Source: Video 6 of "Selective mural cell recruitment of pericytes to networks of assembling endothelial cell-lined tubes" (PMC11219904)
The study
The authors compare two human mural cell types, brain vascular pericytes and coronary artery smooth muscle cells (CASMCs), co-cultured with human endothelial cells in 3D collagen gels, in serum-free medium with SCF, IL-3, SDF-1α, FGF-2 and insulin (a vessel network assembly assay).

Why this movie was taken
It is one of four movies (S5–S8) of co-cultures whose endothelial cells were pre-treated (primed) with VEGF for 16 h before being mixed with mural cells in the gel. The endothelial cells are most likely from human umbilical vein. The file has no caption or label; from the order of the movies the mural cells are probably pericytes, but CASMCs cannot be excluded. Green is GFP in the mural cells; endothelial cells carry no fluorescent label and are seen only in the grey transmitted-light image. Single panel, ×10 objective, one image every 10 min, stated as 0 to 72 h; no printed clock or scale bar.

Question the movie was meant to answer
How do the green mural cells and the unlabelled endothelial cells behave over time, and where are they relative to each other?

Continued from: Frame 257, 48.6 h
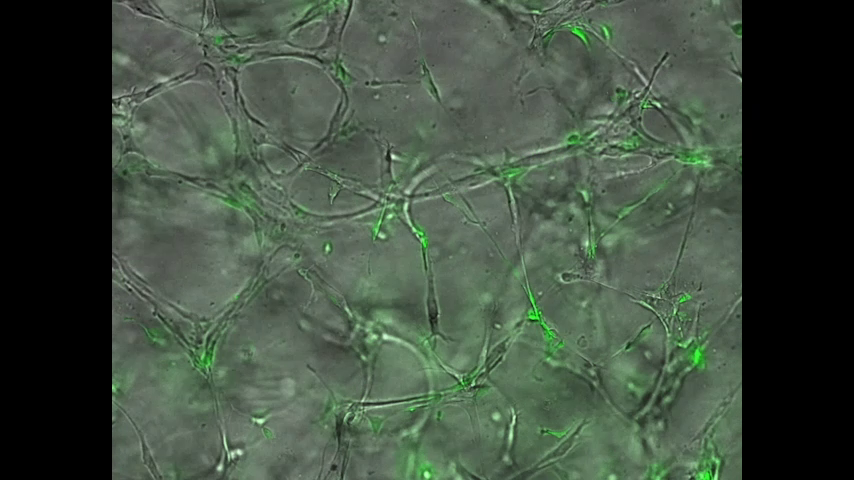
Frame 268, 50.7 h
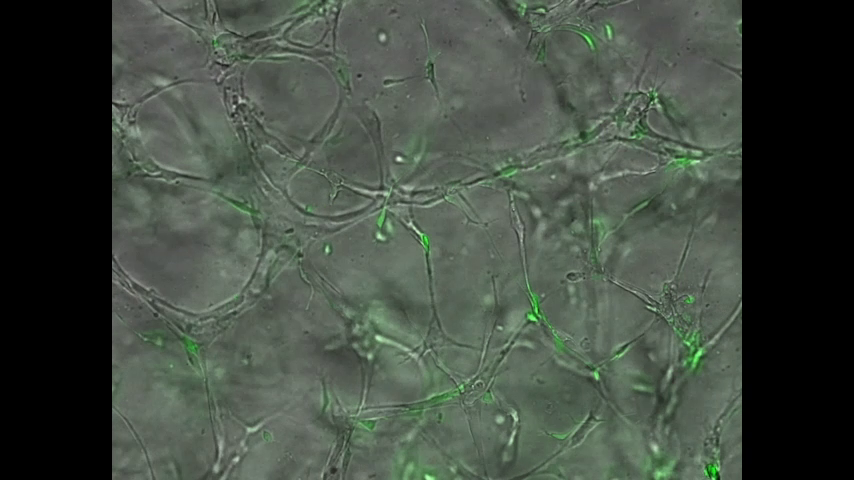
The endothelial cells are reinforcing and branching the lower network, and mural cells spread along links that already exist. From about 49.4 h GFP extends out of the spindle's junction along its lower-right arm. A second GFP-positive cell stretches in from the clump side, and by 50.0–50.7 h both meet at the arm's branch point. This supports mural coverage trailing endothelial links, probably by crawling or spreading. Above, the clump's thin, broken arm becomes a paired-edged cord by 49.8 h, probably as endothelial cells add along it, and a GFP-lined strand reaches down to it.

The central sprout's thick tip flattens into a splayed foot by 49.8 h and now appears joined to the lower cord. GFP remains high on its flank, so unlabelled cells led. Above the central strand, an unlabelled stub lengthens toward the upper-left loop.

On the left, the V-junction rounds into a smooth arc, leaving a GFP-positive cell on the strand below, consistent with contractile tension reshaping the loop.

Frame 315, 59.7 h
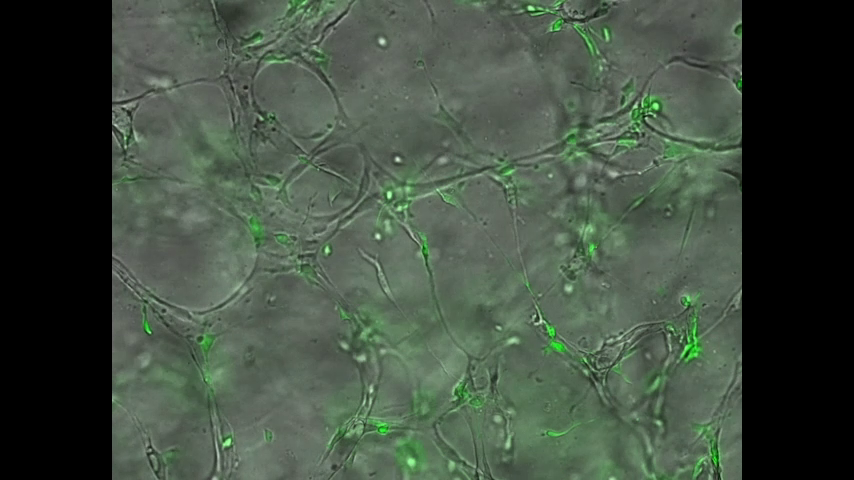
The endothelial cells are abandoning the recently reinforced upper link from the clump and building a thicker connection to the spindle's lower junction. The upper paired-edged cord is gone by 52.2 h, so thickening did not secure it. Unlabelled, presumably endothelial cells then push from the clump toward the lower arm. Clear compartments are prominent at 55.1–56.6 h, and a broad, multi-edged cord joins the junction by 58.1–59.7 h. The compartments fit vacuoles fusing into a lumen, but a continuous lumen is unproven. GFP stays mainly at the clump, and spindle-associated signal shifts toward the junction, so mural cells flank this link rather than cover it.

The central sprout's foot sends an arm sideways that joins the diagonal strand running down from the spindle by about 53 h. That strand, despite mural cells at its upper end, is lost between 55.3 and 55.9 h, and the sprout then meets the lower branch point by about 58 h. GFP concentrates there, suggesting mural anchoring. Above, the stub joins the upper-left loop by 53.8 h, while the right-hand hub borders a newly rounded loop, probably shaped by tension.

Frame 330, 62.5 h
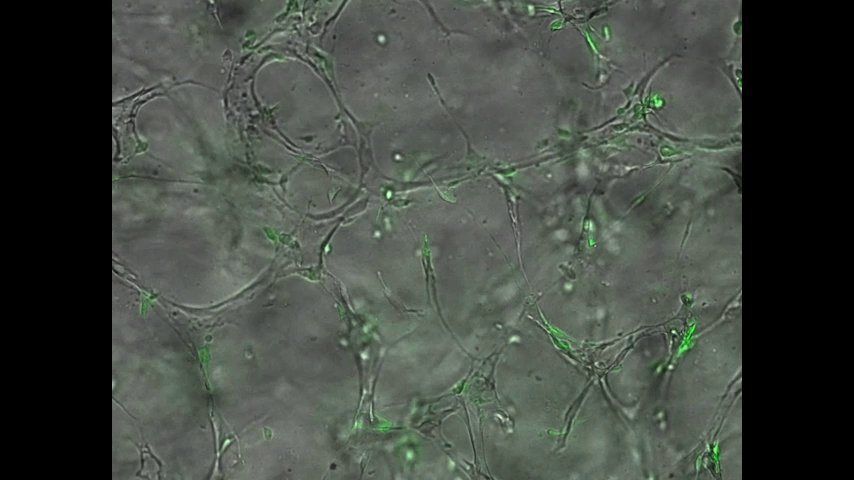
The endothelial cells are condensing a loose, many-stranded web into fewer, cleaner cords, while other links in the network snap. Left of centre, the web beneath the central arch resolves by 61.2–62.5 h into one cord meeting its neighbours at a narrow, GFP-positive junction. A mural cell at its edge is drawn inward between 60.6 and 61.2 h, probably by the same contraction.

Elsewhere, that tension outpulls adhesion. The right-hand loop's upper arc thins but is still continuous at 61.4 h, then opens by about 61.7 h, so its rounding did not make it stable. The central sprout then loses its upper attachment around 61.9 h, leaving only a faint thread and a GFP-positive mural cell at its free tip, although its lower joint holds.

Outgrowth continues. A slender unlabelled cell advances downward and forks its leading end by 61.9 h. Below the spindle's lower junction, a branch by 62.5 h reaches a previously isolated mural cell, so endothelial cells can also come to mural cells. Field-wide dimming prevents judging total coverage.

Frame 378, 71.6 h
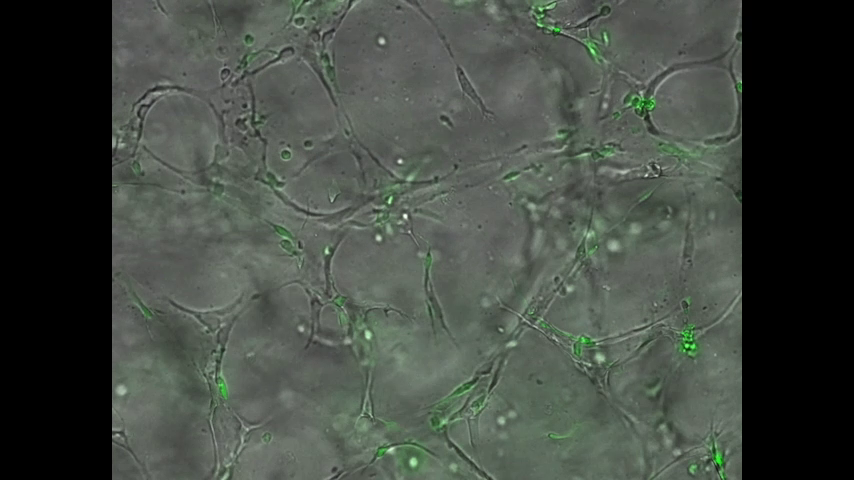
The endothelial cells shift load onto a new diagonal cord as older links fail. The side strand bearing clear compartments loses its lower attachment by 64.0 h, withdraws and disappears. Meanwhile a broad, paired-edged cord forms from the lower branch point toward the mural cells below the hub by 67.1–68.6 h, and it persists. GFP-positive cells already sit at its lower end as it forms and spread only a short way up it after about 69 h, so mural cells may anchor its base while most of its length shows no obvious GFP. Its edges fit a tube or matrix tunnel, but a lumen is unproven.

The right-hand loop's upper arc is continuous again by about 67 h, so its earlier break was reversible. The central sprout loses its lower joint by 67.1 h, then regains a fine upper tether. The upper-left loop opens among rounded bodies, at least one of them GFP-positive, possibly from cell loss, while a neighbouring ring rounds up.

The spindle mural cell compacts at its junction by 67.1 h, leaving a thin process. The clump becomes beaded by 71.6 h, suggesting rounding or stress, though death is unconfirmed. Near the end, mural cells mark several joints, but coverage remains patchy and the network is still remodelling.

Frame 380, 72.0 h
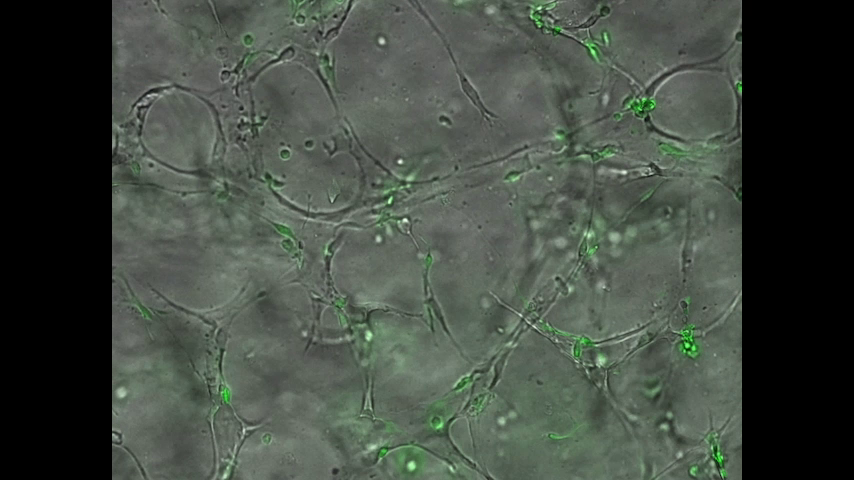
The endothelial cells are still making and breaking links as the recording ends. The central sprout, recently held by only a fine upper tether, gains contacts: its lower process lengthens until it reaches or nearly reaches the diagonal cord, and a splayed arm from the lower central junction straightens into a strand touching its GFP-positive flank by 72.0 h. That tautness suggests a young adhesion already bearing tension. Inside the loop above the central arch, a thin cross-strand gives way, leaving a curled stub, and the loop rounds out, probably under contraction.

At the diagonal cord's lower end, the GFP stretch persists and reaches slightly further up the cord, though it now separates into at least two mural cells, one of them compact, beside a more rounded one. Mural cells therefore still hold the cord's base, but their rounding leaves repositioning or stress both possible, and the main shaft stays without obvious GFP.

Over 72 h, mural cells came to lie along strands and at joints, mostly following endothelial outgrowth, but coverage stays patchy and neither stability nor continuous lumens are established.

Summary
Endothelial cells build a network by protruding, joining and pulling through collagen, while mural cells attach to and crawl along it. In related assays, integrin α2β1, Cdc42/Rac and MT1-MMP drive the endothelial steps, and PDGF-BB, PDGF-DD, endothelin-1, TGFβ1 and HB-EGF from endothelial cells together support pericyte recruitment, proliferation and basement membrane deposition (PMC9441561); this movie shows none of these molecules. At 0 h both populations were mostly separate, rounded cells. Unlabelled cells elongated by about 3 h, joined from about 4.6 h, and formed branched cords by 9 h and loops by 34 h.

The network never fully settled, although frame-to-frame change lessened after about 50 h. Links broke, recoiled and often re-formed, as at the right-hand hub (lost by 28.5 h, bridged again by about 33 h, a full cord by 35.9 h), most simply because contraction exceeded adhesion. Mural cells elongated, moved along strands and gathered at joints, clearly by 41–49 h. From 50 to 72 h, strands thickened, merged or were lost, and some loops became nearly circular. By 72 h several mural cells were compact or beaded and rounded bodies, at least one GFP-positive, lay in the upper-left loop. Continuous lumens were not established.

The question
The movie answers this partly. GFP-positive mural cells begin scattered among unlabelled cells (0.0 h), then become spindles along strands (34.0 h) and concentrate at junctions and branch points (41.4, 48.6 h). In comparable cultures pericytes crawl up and down tubes and sometimes change tubes (PMC9441561), which fits the movements here. Unlabelled, presumably endothelial cells usually lead outgrowth, with mural cells following or flanking; an exception is a GFP-positive process that probably bridged a broken cord at 15.2 h. At 72.0 h, mural cells remain on strands and at joints, but long stretches lack obvious GFP and some mural cells sit apart. Changing brightness and focus prevent measurement of coverage, and one plane cannot prove that mural cells lie on the outer tube surface. Without a labelled comparison, effects of VEGF priming cannot be judged, nor mural identity confirmed.

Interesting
1. Mural contact often failed to preserve links: the spindle junction's upper-right arm broke by 47.1 h beside bright GFP, and its lower diagonal strand by 55.9 h. Attachment may precede mechanical stabilisation. I am fairly confident of the losses, not their cause. Test it by comparing link lifetimes with and without mural contact, alongside basement membrane imaging and mild contractility inhibition.

2. Loops rounded (48.6, 72.0 h) while other strands were pruned, suggesting that tension balance selects network shape; the right-hand loop's arc opened at about 61.7 h and closed again by about 67 h. Confidence is moderate; lumen pressure or matrix loss could contribute. Laser-cut single strands, measure recoil and track collagen strain, with and without MT1-MMP inhibition.

3. A presumably endothelial, compartment-bearing cell slid along a strand while adjacent mural GFP stretched, then shortened (about 42–46 h). The two cells may move as a coupled unit. Confidence is low to moderate, because focus or independent movement could mimic this. Label endothelial membranes and nuclei, image in 3D, and block N-cadherin or PDGF receptor-β.

